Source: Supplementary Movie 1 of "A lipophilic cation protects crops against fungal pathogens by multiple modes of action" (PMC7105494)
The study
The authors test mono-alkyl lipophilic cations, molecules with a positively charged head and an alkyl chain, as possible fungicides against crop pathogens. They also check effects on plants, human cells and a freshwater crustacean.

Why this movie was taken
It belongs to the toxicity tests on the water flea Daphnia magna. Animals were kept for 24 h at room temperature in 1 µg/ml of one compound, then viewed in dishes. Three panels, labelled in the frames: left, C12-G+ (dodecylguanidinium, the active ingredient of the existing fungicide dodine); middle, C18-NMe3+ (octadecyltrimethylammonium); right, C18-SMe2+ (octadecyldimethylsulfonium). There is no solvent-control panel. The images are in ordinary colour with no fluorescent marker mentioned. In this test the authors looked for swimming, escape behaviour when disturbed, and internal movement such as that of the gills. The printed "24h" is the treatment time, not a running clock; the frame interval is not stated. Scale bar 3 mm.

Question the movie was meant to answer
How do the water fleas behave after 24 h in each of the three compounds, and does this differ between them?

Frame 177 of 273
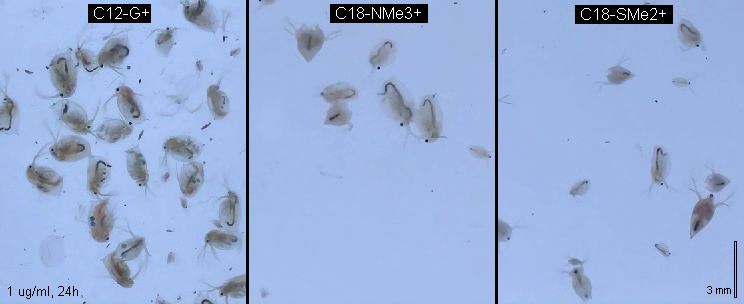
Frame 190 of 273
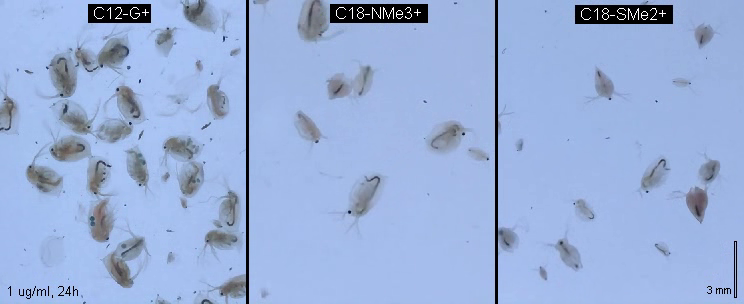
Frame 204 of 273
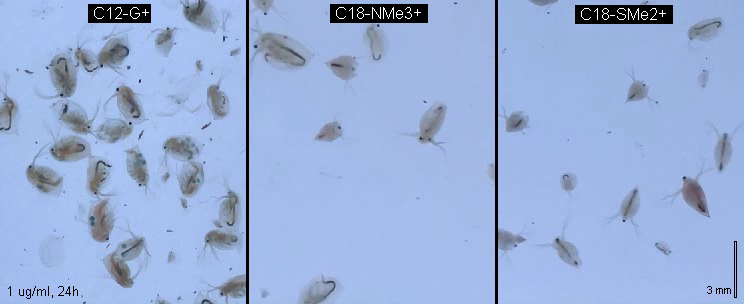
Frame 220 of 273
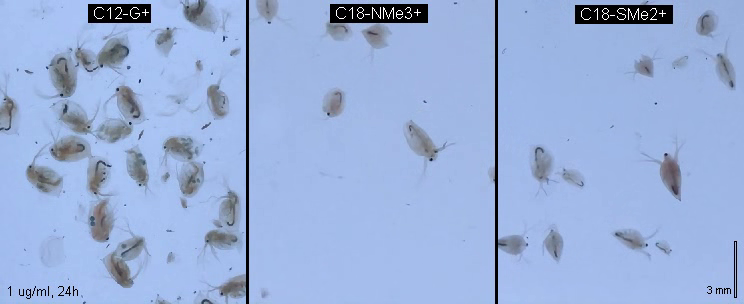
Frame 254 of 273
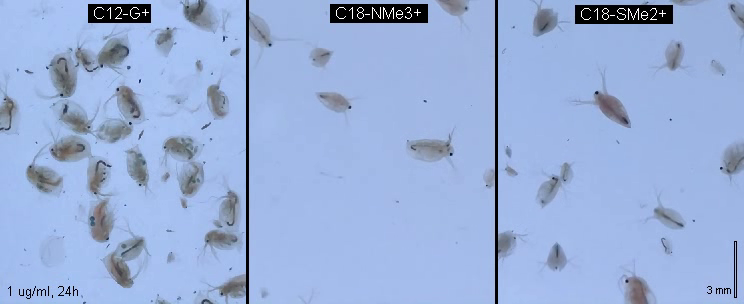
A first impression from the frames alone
Brood bodies rearrange inside one otherwise motionless C12-G+ female, then settle. Seen in frames (notes 15-19): dark bodies in one brood chamber shift relative to one another, the hindmost separates from the rest, and the group then holds a new position. The mother's outline, eye and antennae and the neighbouring broods stay fixed. A current, camera shift or compression flicker should not act on one brood alone. Known: abdomen and limb movements ventilate the brood chamber in healthy Daphnia (PMC7540781), and flatworms can enter broods (PMC12100763). Inference: late embryos may outlast the mother's swimming because they lie inside the carapace and egg membranes, or the mother may retain abdominal movement after losing antennal movement. Either would mean that immobility overstates death in this dish. An intruder or delayed passive slump remains possible. The contact sheets are too coarse to choose.

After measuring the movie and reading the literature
Brood shifts inside one immobilised water flea
In a dodine-treated dish where the water fleas had stopped swimming, the young inside one mother's brood pouch (one event) were jostled for about 64 frames while her head, antennae and limb region did not visibly move; what moved them could not be tested.

First, what is missing: nothing in this movie can test the cause. That needs high magnification, brood culture, a solvent dish and a known frame interval. There is one event, in one female, in one movie.

What is seen is clear. Dodine (C12-G+) at 1 µg/ml leaves a dish of water fleas that do not swim. In one brood-bearing female the brood is still for about 180 frames; then, from frame 181-182 to about 245, its visible bodies turn, separate and regroup, and keep a new arrangement. Of 14 segmented objects covering the larger animals (some are touching animals merged), only this one changed: 16.1 and 15.4 grey levels between the video's own refresh frames, against at most 4.4 in the other 13. By eye, about 1 of 5 clear broods moved. Her eye, thorax and antenna, her neighbours and debris stay put, and nothing is seen crossing the carapace.

The mother may not be wholly still. In refresh frames 151-201 the tip of her abdomen, away from the brood, changes more than any of 12,942 comparison patches (5.48 against a maximum of 5.17). In 201-251 it does not (2.50, reached by 14%). The shift is at most 0.6 px, about 30 µm, and abdomen and nearest brood body start within about a frame, in no resolvable order.

In healthy Daphnia the abdomen flexes to open and close the pouch (PMC4108089) and its movement pumps water through it (PMC7540781). I infer residual abdominal movement at about 40%. Self-moving young (20%), an intruder already in the pouch (20%; flatworms do this, PMC12100763) and passive slump (20%) remain. Neonates described as almost immobile weaken the second; abrupt start and reversals weaken the last.

The proposed consequence, that immobility overstates death, is weakly supported. The paper says C12-G+ immobilised all animals at about 1 µg/ml, but its Methods count internal motility as life, so this female could have been scored alive. Fig. 8e shows about 1% alive at that dose, by eye, which one such animal does not contradict. That movements fail separately is known, as for post-abdominal and limb activity under fipronil (PMC8241664). What remains new is a single sighting of a brood rearranging in an immobilised mother, not reported in what I read of the paper or in any paper I opened.

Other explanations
1. Late embryos or neonates moving themselves (about 20%). For: several bodies reorient at different times; small dark spots at the ends of two bodies could be eyes (unresolved). Against: neonates in the pouch are described as almost immobile; the abdomen changes too.

2. A small intruder already in the pouch (about 20%). For: flatworms 0.31-0.51 mm long move between embryos in D. magna pouches, and infected fleas sometimes flex the postabdomen (PMC12100763). Against: nothing seen entering or leaving; about four bodies before and after; no single transit along the pouch. A transparent or brood-sized intruder is not excluded.

3. Passive slump or post-mortem relaxation (about 20%). For: new arrangement held; the other 13 objects are still, so a lifeless dish is plausible; the abdomen signal is weak in the second interval. Against: abrupt start after about 180 still frames; reversals.

4. Current, camera shift or codec artefact (under 1%): excluded by still eye, debris and neighbours and the refresh-frame test.

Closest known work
Nearest: PMC8241664 (opened): under fipronil, D. magna heart rate, post-abdominal claw and limb activity differ in sensitivity from swimming and immobilisation. Same principle that movements fail separately; different toxicant, no brood.

PMC4108089 (opened): abdomen flexes to open/close the pouch; neonates almost immobile in it. Same anatomy, no toxicant.

PMC7540781 (opened): abdominal movement pumps a brood current; not an immobilised mother.

PMC12100763 (opened): flatworms move between embryos in D. magna pouches; the intruder rival, not seen here.

PMC7603018 (opened): heartbeat scored beside immobilisation and lethality; no brood.

Left as new: only the single sighting of a brood rearranging inside an immobilised mother, which no opened paper shows. The search covered open-access titles and abstracts only.

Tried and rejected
Compression refresh: rejected. Drift or current: rejected. Object crossing from outside: none seen. One traveller passing through the pouch: motion centroid wanders, no clean transit. Abdomen leading the brood by 4-5 frames: suggested by temporally smoothed traces, not upheld unsmoothed. Abdomen tip moving in both later refresh intervals: claimed in the first version, upheld in 151-201 only once the brood edge is excluded and a patch null is used. Similar events in other C12-G+ objects: 0 of 13. Small drifting or pivoting objects and a slight change at one animal's edge were seen. Small heart or limb beating in any animal, including this mother, could be hidden by resolution and compression.

